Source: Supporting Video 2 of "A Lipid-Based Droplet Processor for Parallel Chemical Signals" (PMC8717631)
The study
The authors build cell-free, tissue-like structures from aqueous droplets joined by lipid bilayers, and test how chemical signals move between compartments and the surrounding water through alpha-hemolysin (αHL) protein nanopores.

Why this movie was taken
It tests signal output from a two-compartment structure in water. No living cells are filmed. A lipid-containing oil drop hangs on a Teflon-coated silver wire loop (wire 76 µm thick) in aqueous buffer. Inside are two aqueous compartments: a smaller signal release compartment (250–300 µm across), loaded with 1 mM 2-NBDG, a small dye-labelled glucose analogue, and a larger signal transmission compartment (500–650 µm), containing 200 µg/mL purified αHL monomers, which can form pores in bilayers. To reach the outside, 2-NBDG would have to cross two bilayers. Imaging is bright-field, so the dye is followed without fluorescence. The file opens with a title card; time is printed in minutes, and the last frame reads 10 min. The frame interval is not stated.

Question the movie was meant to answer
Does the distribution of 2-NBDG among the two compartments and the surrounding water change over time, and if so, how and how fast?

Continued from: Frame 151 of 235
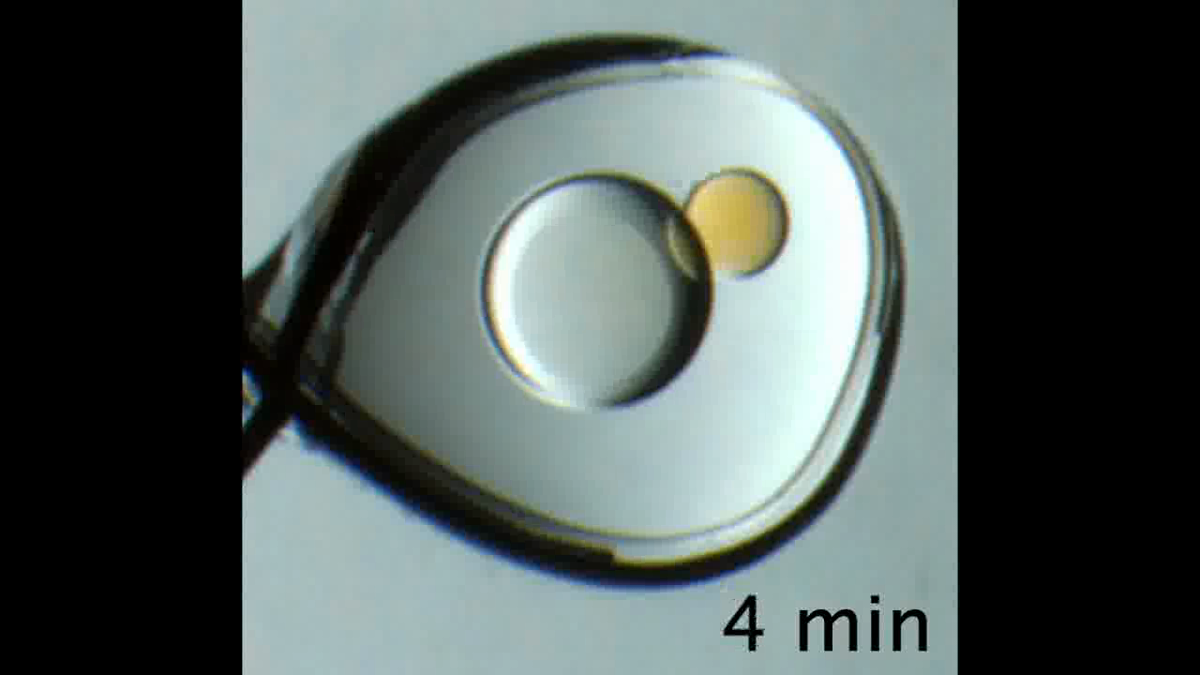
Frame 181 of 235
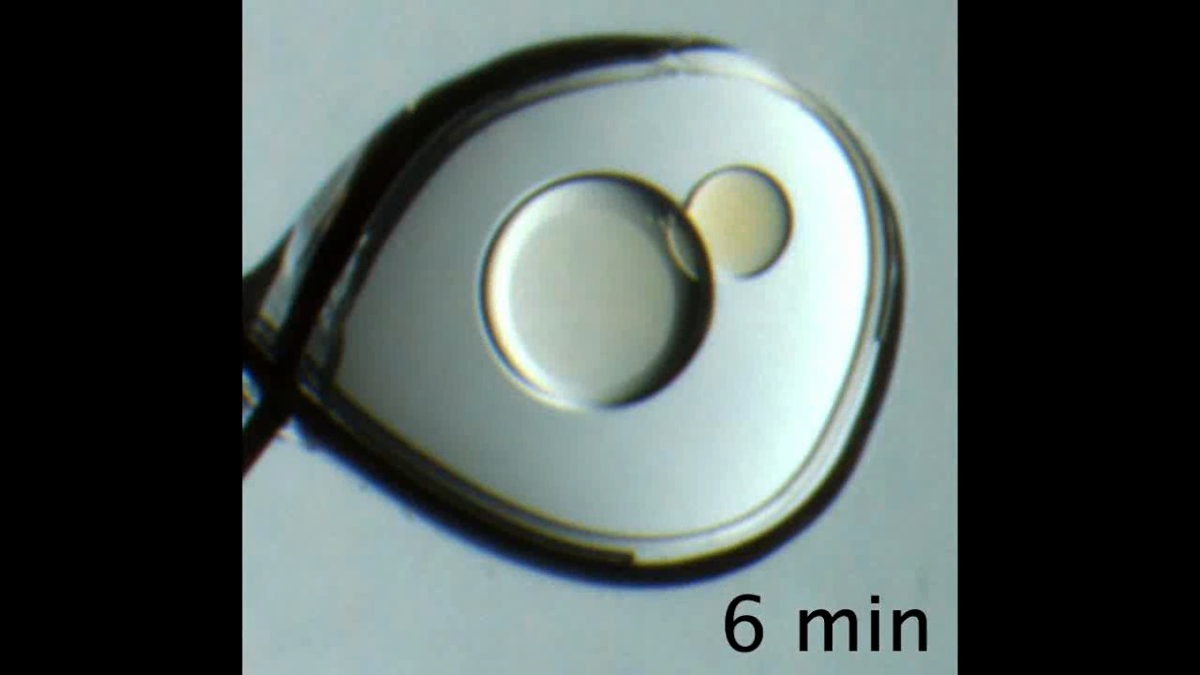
2-NBDG is now passing from the release compartment into the transmission compartment: between 4 and 6 min the former fades at each printed minute, while its neighbour's central disc gains an even tint that the surrounding oil lacks. This paired loss and gain confirms the earlier fade and makes a compression effect unlikely. With spherical shapes assumed, the release compartment holds about half its starting dye at 5 min, and its neighbour's tint accounts for roughly the other half.

The fractional loss climbs from about an eighth between 2 and 3 min to about a third per minute by now, which fits αHL heptamers accumulating in the shared bilayer, although bilayer growth would act the same way. The release compartment has also widened by about 7% since 2 min, so some water may be entering. That could dilute the apparent absorbance by little more than a tenth, against a fall of about 70%. Both outlines and the boundary arc persist, so rupture is unlikely. The even tint fits diffusion mixing the dye faster than the membrane admits it.

The release compartment still absorbs more despite its shorter light path, so its concentration remains higher and should keep driving transfer. Between 5 and 6 min its neighbour darkens less than the loss would predict, a first hint that some dye may be leaving the structure, although the bath looks unchanged.

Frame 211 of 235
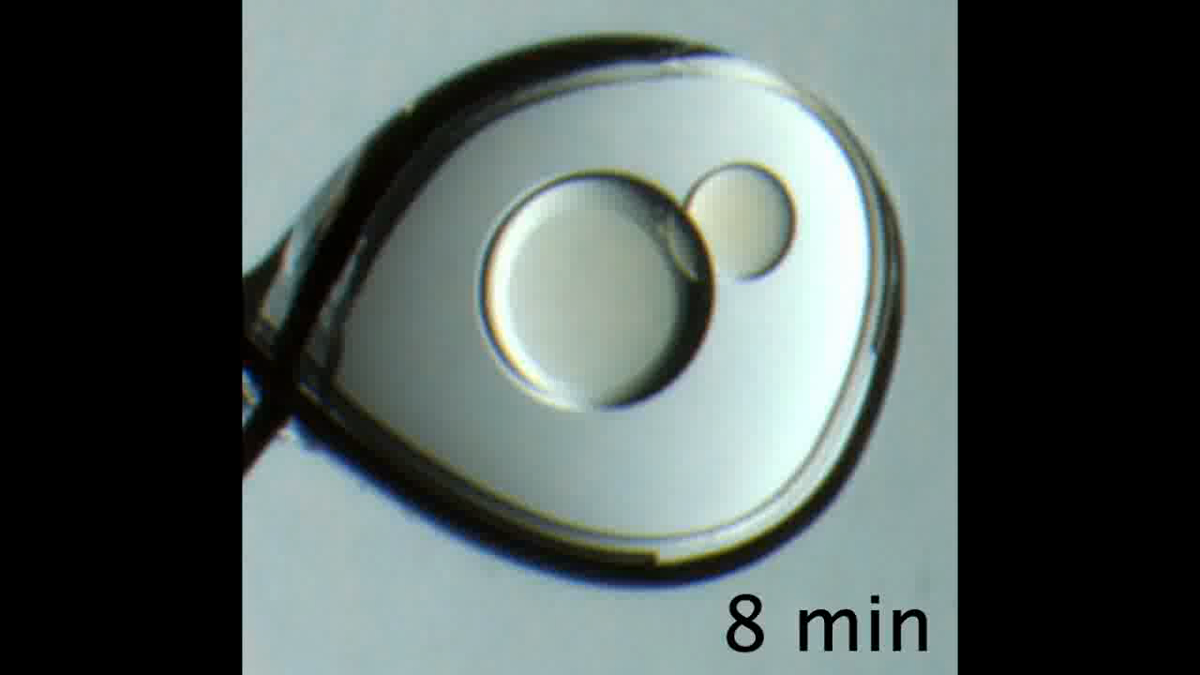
The release compartment has now given up most of its visible 2-NBDG: it fades at both the 7 and 8 min steps, leaving only a pale tint of about an eighth of its starting absorbance. The dye appears to be running down its gradient through the shared bilayer, as expected for αHL pores that stay open. The release compartment's shorter light path means it still holds the higher concentration.

The release compartment is clearly swelling or spreading: it is now about 12% wider than at 2 min, while its neighbour has widened by only about 2%. If it stayed spherical, its volume has grown by roughly 40%, probably by osmotic water entry, though flattening could contribute. Either change would lower the absorbance by about a fifth, so dye loss still explains most of the fade. The outlines and the boundary arc persist, with no sign of rupture.

The transmission compartment's tint has stopped growing although its neighbour has kept losing dye. Dilution in the larger volume does not explain this, because the dye released since 6 min should still have deepened the tint by about a third. Dye is therefore probably leaving the transmission compartment about as fast as it enters, as a porous second bilayer would allow, or escaping straight from the release compartment. The bath shows no visible dye, so the exit is inferred from what is missing.

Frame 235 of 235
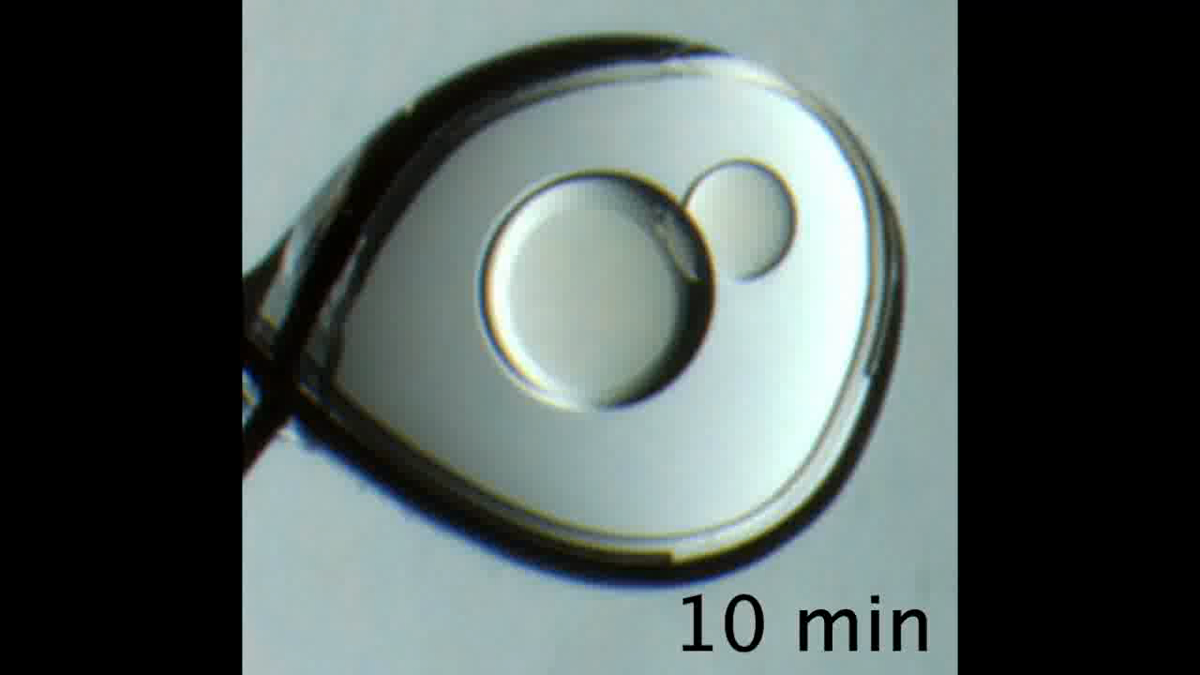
The release compartment has now lost nearly all its visible 2-NBDG: its pale tint weakens again at 9 min and by 10 min, to about a twentieth of its starting absorbance. These last losses are small in amount but still remove roughly a quarter or more of what remains each minute, as expected for passive diffusion as the gradient runs down. Over the whole movie the dye stays put for about 2 min, probably while bilayers form and αHL assembles, starts to leave by 3 min, and drains over the next 6–7 min.

The transmission compartment's faint tint also weakens slightly. Full retention should give it nearly a fifth of the release compartment's starting absorbance, but it shows less than a tenth. Assuming spherical shapes, both compartments now hold dye at about 0.04–0.05 mM, near half of what even sharing would leave, so roughly half the dye is missing from the structure. Release into the bath is the likeliest fate. Bleaching is less likely, because absorbance held steady through the first 2 min. The bath shows no detectable dye, and the missing dye could have left through the second bilayer or directly from the release compartment.

Both compartments remain separate. The release compartment is now about 15% wider than at 2 min, yet swelling on that scale would cut absorbance by only about a quarter, so rupture and dilution by water still cannot explain the fade.

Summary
This cell-free structure passes a small molecule between lipid-bounded aqueous compartments by passive diffusion. αHL in the transmission compartment can insert into its membranes; in other work it forms heptameric pores about 1.4 nm wide (PMC5570938) that let through molecules the size of 2-NBDG (PMC7736871). At 0 min the dye was confined to the release compartment. By 1 min the compartments overlapped broadly, probably as their shared bilayer formed or grew. Between 1 and 2 min a flat disc appeared in the transmission compartment, probably its bilayer with the bath. The release compartment kept its dye through 2 min, had lost about an eighth of its absorbance by 3 min, faded fastest from about 3 to 6 min, and was nearly clear by 10 min, while widening by about 15%. From about 3 min its neighbour gained a faint, even tint, which levelled off at about 5–6 min and then weakened slightly. Both compartments stayed separate, so gradual transfer through a membrane fits better than rupture. αHL pores are the likely route, but neither pores nor a pore-free control is shown.

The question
Yes, the distribution changes. 2-NBDG stays in the release compartment for about 2 min, then leaves over roughly 7–8 min, at up to about a third of the remainder per minute by 4–6 min. Frames 101 and 114 (0 and 1 min) show the loaded state, 151 and 181 (4 and 6 min) the fade and the neighbour's tint, and 211 and 235 (8 and 10 min) near-depletion. Transfer into the neighbour is well supported: until about 5 min its gain roughly balances the loss. After that the neighbour stops gaining while the release compartment keeps emptying, and by 10 min the two together hold only about half the starting dye. Release into the water is therefore supported by the missing dye but not seen, because the bath never visibly changes. The exit could be through the second bilayer or straight from the release compartment. Amounts are approximate because views advance once per minute, absorbance was not calibrated and spherical shapes were assumed.

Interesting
1. Loss of dye starts slowly and then speeds up, from about an eighth to about a third of the remaining absorbance per minute. This could reflect αHL assembly, bilayer growth, or both. I am fairly confident of the lag but not its cause. Varying the αHL dose, adding preformed heptamers, and recording current and capacitance would separate pore number from bilayer area.

2. Dye export seems to lag behind transfer. The two compartments account for nearly all the dye until about 5 min, then progressively less, although the disc that is probably the bath bilayer appears by 2 min. The second bilayer may need time to gain pores, or may export noticeably only once its own side holds dye. I am moderately confident of the shortfall and less so of the route. Fluorescence sampling of the bath, with αHL left out, would test this; side-view imaging would show which compartments touch the bath.

3. The release compartment widens by about 15% between 2 and 10 min, roughly a 50% gain in volume if it stays spherical, while its neighbour widens by about 2%. Osmotic water entry could cause this, though flattening is possible. I am confident of the widening, not of its cause. Matching or shifting osmolarity while measuring volume in three dimensions would test it. Adding a large dextran that cannot pass αHL would also separate dilution from pore-selective loss.

